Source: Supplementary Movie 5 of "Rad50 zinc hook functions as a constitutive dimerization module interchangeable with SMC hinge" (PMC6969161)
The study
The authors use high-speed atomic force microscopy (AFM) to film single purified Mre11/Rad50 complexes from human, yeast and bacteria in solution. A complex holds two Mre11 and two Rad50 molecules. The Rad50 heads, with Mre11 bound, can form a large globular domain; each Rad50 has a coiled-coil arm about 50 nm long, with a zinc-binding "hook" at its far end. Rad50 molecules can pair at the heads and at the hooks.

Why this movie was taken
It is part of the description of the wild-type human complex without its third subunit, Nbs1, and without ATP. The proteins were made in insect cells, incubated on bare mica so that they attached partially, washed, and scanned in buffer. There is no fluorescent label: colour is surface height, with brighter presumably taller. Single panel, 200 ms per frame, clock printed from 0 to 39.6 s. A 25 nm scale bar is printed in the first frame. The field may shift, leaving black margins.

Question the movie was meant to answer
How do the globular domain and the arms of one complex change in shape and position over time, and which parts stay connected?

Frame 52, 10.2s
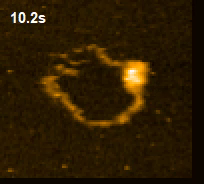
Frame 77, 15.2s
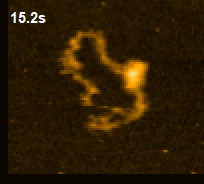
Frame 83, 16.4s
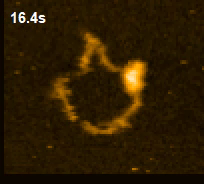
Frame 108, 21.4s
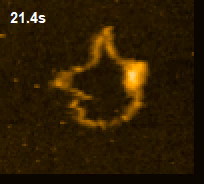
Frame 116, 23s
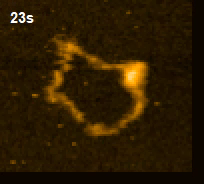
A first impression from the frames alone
Matching corner in both arms beyond a straighter head-proximal segment. The better-held arm makes a sharp corner roughly 15 to 20 nm from the globule at 6.6, 12.4, 16.8, 18, 23.8, 29.4, 30.6, 36.4 and 37.2 s, alternating with smooth arcs (9, 15.8, 25 s). It folds back close to this place at 28.2 s. The mobile arm often has a straight limb of similar length before its apex (16.4, 19.2, 21.4 s). Two identical proteins bending at similar distances suggests an intrinsic joint beyond a stiff neck, not chance adsorption. RAD50 coiled-coil interruptions are known, but mapping the bend to one is inference.

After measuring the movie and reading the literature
Rad50 arm bends at an elbow, already drawn
In this movie of one DNA-repair complex, the steadier arm tends to bend about 18 nm beyond its head, where the authors had already drawn an elbow, but the second arm and most other filmed arms do not share that exact place, and sticking to the surface cannot be excluded.

Rad50 has two long coiled-coil arms. The first reader saw the steadier arm of this complex make a corner 15-20 nm from the head, thought the other arm matched, and proposed a built-in joint beyond a stiff neck.

What cannot be settled comes first. To tell a joint in the protein from a spot held by mica, the head and neck would have to move over the surface; they never do. The other available test, other molecules, was run and went mostly against a shared position.

I traced the ring in 167 frames and plotted turning against distance. In the steadier arm the corner is real: the largest turn falls 22-28 nm from the globule centre in 89 of 167 frames, where 41 would be expected by chance. The mean peak, 25 nm, is about 18 nm from the globule edge and the same in both halves of the movie. Synthetic rings without a joint show no such peak. Nearer the head the arm hardly moves; beyond about 24 nm its spread climbs. But sharp turns, 45 degrees or more, occur there in only 16 of 167 frames, and corner and arc are ends of one distribution, not two states.

The match between arms fails. The mobile arm's corners spread over 15-33 nm, and both arms bend at 22-28 nm together in 30 frames, against 27 by chance. The variability of bending has no maximum at 25 nm, so a soft hinge is not shown. In the other traceable movies one arm of movie 6 has an excess at the comparable distance (35 of 84, 21 expected); the other four arm groups, including the hook mutant (25 of 126, about 32 expected), do not.

I therefore put an intrinsic bend zone, positioned by adsorption, at about 45%, and a purely mica-held neck at about 40%.

The elbow itself is in the source paper. The text describes an arm 'bent like an elbow at a particular position', gives a flexible region and weak adsorption as causes, and cites movies 5 and 6 for the ring's shape changes. Fig. 2c marks the place with ovals on both arms. Supplementary Fig. 1 plots only overall persistence length. A referee doubted the elbow and the authors trimmed it. A later review ties sharp bends to two interruptions in the human coiled coil, citing a 2003 study I could not find or read.

What is added is a distance for one arm of one molecule and counts showing that the arms do not match. Cause is untested.

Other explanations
1. Mica holds the neck of the steadier arm and the bend is where adhesion ends (about 40%). For: the s = 25 nm point stays within about 1 nm in the earlier blocks and 1-2 nm later; the peak is narrow only in the arm that does not move, and other arms differ; authors and a referee raise it. Against: the mobile arm also bends, in an overlapping zone, while moving. Not decidable here.
2. Closed-ring geometry of a semiflexible chain (about 12%). For: turning at 25 nm trades off with turning at 30-33 nm (r -0.41 to -0.46); the referee suggested buckling. Against: a smooth synthetic ring gives a flat mean profile.
3. Raster or tracing artefact (about 3%). The limb lies near the fast-scan axis, but the bend grows, not fades, when the limb points 20-60 deg up from it, and the synthetic control is clean.

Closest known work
PMC6969161 (source, opened): nearest. Same elbow, same movie, both arms in the drawing, same two causes; gives no distances or per-frame statistics.
PMC10418313 (review, opened): human RAD50 coiled coil has two interruptions giving flexibility and 'rapid and even sharp bending observed via atomic force microscopy', citing van Noort et al. 2003 PNAS, 'The Coiled-Coil of the Human Rad50 DNA Repair Protein Contains Specific Segments of Increased Flexibility'. That study was not found in the search and not read, so its positions were not compared.
PMC8279761 (cohesin elbow, not opened) and PMC4785793 (condensin arms by high-speed AFM, not opened): related proteins.
Left as new: only a distance for one arm, and counts that weaken the matching claim.

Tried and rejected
Matching position in the two arms: 30 frames against 27 expected, r = -0.25. Two-state switching: one hump, nearly memoryless at 200 ms. Local soft hinge: SD of turning has no peak at 25 nm. Shared position across molecules: excess in 1 of 5 arm groups. Second shared bend at 41 nm: no excess in the mobile arm. Topmost point of the mobile arm (median 35.5 nm): mixes spikes and hook-side loops, not used. Mica-versus-contour test: cannot be run on this movie.

